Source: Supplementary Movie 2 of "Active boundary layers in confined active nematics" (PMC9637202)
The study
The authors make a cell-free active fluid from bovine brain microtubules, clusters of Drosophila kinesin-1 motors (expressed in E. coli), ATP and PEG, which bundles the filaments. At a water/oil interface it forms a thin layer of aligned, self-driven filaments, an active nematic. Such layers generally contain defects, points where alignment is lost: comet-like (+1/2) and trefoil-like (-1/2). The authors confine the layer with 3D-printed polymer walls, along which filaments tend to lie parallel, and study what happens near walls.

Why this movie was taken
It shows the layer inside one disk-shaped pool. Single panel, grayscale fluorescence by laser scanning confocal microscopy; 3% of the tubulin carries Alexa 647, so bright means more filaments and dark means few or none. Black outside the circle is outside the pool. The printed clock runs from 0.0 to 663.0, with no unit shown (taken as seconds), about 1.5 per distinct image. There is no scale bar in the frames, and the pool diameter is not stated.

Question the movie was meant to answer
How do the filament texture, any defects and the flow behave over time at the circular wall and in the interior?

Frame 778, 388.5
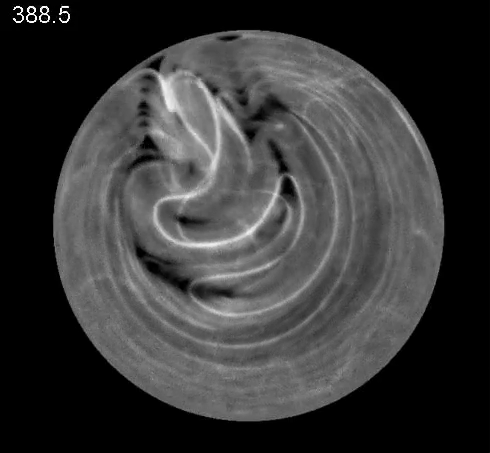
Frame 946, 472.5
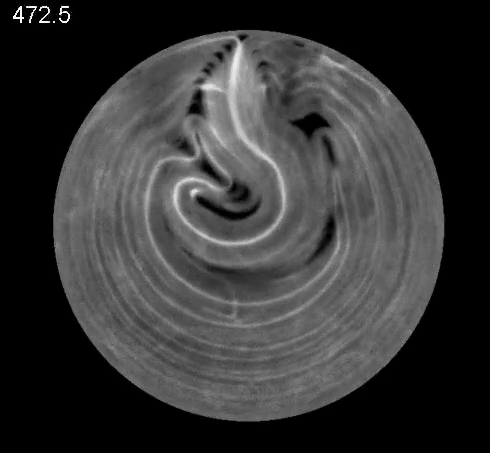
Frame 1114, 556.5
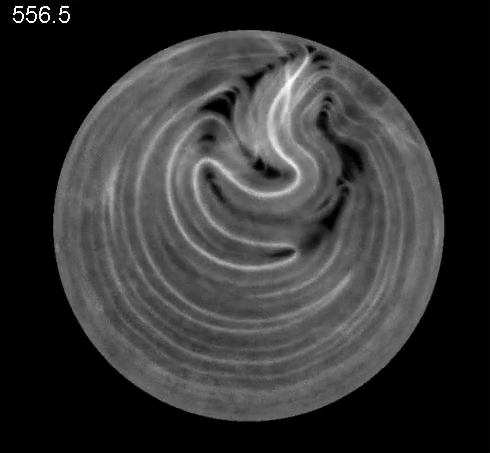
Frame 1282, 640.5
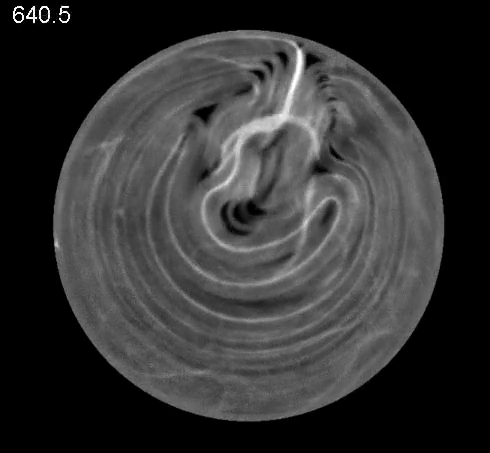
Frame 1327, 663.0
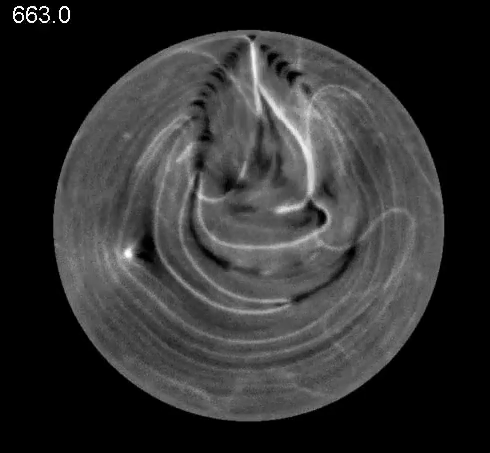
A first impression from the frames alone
The interior rhythm seems to fail before the wall seeds defects, not after. The notes link irregular folding with new wall gaps but leave the order open. Their times give an order in all three cases. The beat lasts to about 324, tight packed folds appear by 333, and the gap opens at 336. The beat lasts to about 444, the fold loosens by 459, and wall voids appear near 472. The beat lasts to about 612, the bundle is disturbed by 627, and the next gap opens at 649.5. A crumpled or displaced bundle may block the inward sink, so incoming wall filaments are compressed and buckle off the wall. The loop would then be interior jam, wall seeding, further irregularity, fusion, then beat. The order comes from the noted times; the causal reading is inference, with only three cases.

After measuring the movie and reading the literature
Slow beats often come before wall tears
In one small pool, unusually long swings of a beating filament bundle were followed by a new tear in the wall layer more often than normal swings (7 of 12 against 8 of 62), but the pool is a single case and nothing shows that the swing causes the tear.

What cannot be answered comes first. Whether a failing bundle causes the wall to tear needs a local perturbation or many pools, and neither exists here. The jam mechanism could be tested, and the test went against it.

One wall defect roots a bright bundle that swings from side to side between two rows of dark crimps. The reader saw three cases in which the swing went wrong before the wall tore. The tearing times are right, and there are 15 births in all. The order is clean in one case. After a long steady beat, peaks spaced 13.5 to 15 apart became 16.5 and 25.5 apart. The interior left its normal shape at 325.5, the wall dimmed at 333, and the void opened at 336. Different interior regions gave onsets of 318 to 330. In the second case the fold departs at 459, about 13 before the tear, but an earlier dip recovered, and the wall had been almost as dim some 20-30 units before the tear. In the third, wall and interior change together at 625-631.

General irregularity predicts nothing: it precedes 15 of 15 births but also 96% of random times outside the regular stretch. A narrower measure does better. When a half-swing lasted beyond 12 units, a birth followed within 15 units in 7 of 12 instances, against 8 of 62 for shorter swings (p=0.024). Leaving out the quiet stretch weakens this to p=0.05, and other tracking settings give 0.006 to 0.087. The limit was chosen after seeing the first case, births cluster, and five long swings had no birth.

If a jam blocked the sink, inflow along the wall should fall before births. It does not over 15 births (p=0.78 for level, 0.91 for deceleration), though the tracker is noisy on real frames. Faster drift of the wall defect coincides with the first failure but is missing in the other two. In the 130 um pinned pool four beats were prolonged, with visibly irregular folds, and no new wall defect was seen; that pool is smaller, so this shows only that irregular beating need not be enough.

I favour one coupled event in which the swing stalls, a flank fades and the wall layer tears last; the link is inferred. The source paper already marks births on an oscillating stress trace and says they come at its extremes, and Supplementary Fig. 3 shows a birth like the second case. What remains is a modest statistical warning sign from a single pool.

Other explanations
1. Interior jam blocks the sink and wall filaments buckle (the reader's reading), about 10%. The needed test came out against it: inflow before 15 births is not lower (2.20 vs 2.06 deg/unit expected, p(low)=0.78) and does not decelerate (p=0.91). For: inflow 1.93 to 1.38 in 324-336, and a minimum of about 0.65 near 625. Against: about 1.3 near 305 with no birth; inflow high at births 2 and 3. Imposed shifts were recovered, but real-frame correlation is about 0.55, so a small local slowing could be missed.
2. Wall-side change first (faster drift of the wall defect), about 12%. In case 1 drift reaches 0.49-0.61 deg/unit at 322-337, beyond its earlier 1% limit of 0.39; 15-unit windows first pass that limit at a start of 315. This coincides with the interior change and does not clearly precede it. There is no such rise in cases 2 and 3, so 1 of 3.
3. Coincidence, shared clustering of irregular beats and births, or tracking disturbed by the births, about 18%. Supported by the base rate and by the p values rising to 0.024-0.087 once the quiet stretch is removed.
4. Imaging artefact: unlikely. Flash only at 15-16.5, slow bleaching (91 to 71), no repeats among kept frames.

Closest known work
Nearest opened: PMC9637202 (source). Same: nucleation linked to the oscillating whole-pool stress, at its maxima or minima; bend instability as mechanism; beating plume. Left as new: prolonged swings raise the frequency of births in the next 15 units (7/12 vs 8/62, one pool). Opathalage et al. 2019, known to me only through PMC9637202: stress minimum just before periodic nucleation; the id I tried from memory is not in the open collection, so not opened. Sanchez et al. beating bundles: not opened. PMC5121334: abstract only, periodic defects on shells, no wall. Eight searches found no paper reporting this lag, but the open collection lacks much of this field.

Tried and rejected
Interior irregularity as a predictor: no specificity. Wall inflow as jam signal: no effect. Distance of births to bundle-angle extremes: p=0.47 or 0.06. My earlier statement that wall drift preceded the first failure is withdrawn: it coincides, in 1 of 3 cases. Wider birth window (9-27 after swing start: 9/12 vs 11/62) dropped because it counts births before the swing is known to be long. Similarity to the previous 60 units: unstable baseline. First Movie 5 kymographs had wrong centres for two pools, redone. Not possible here: local perturbation of the bundle, and many independent pools. Only every third file frame was decoded, which still covers each 1.5-unit clock step.

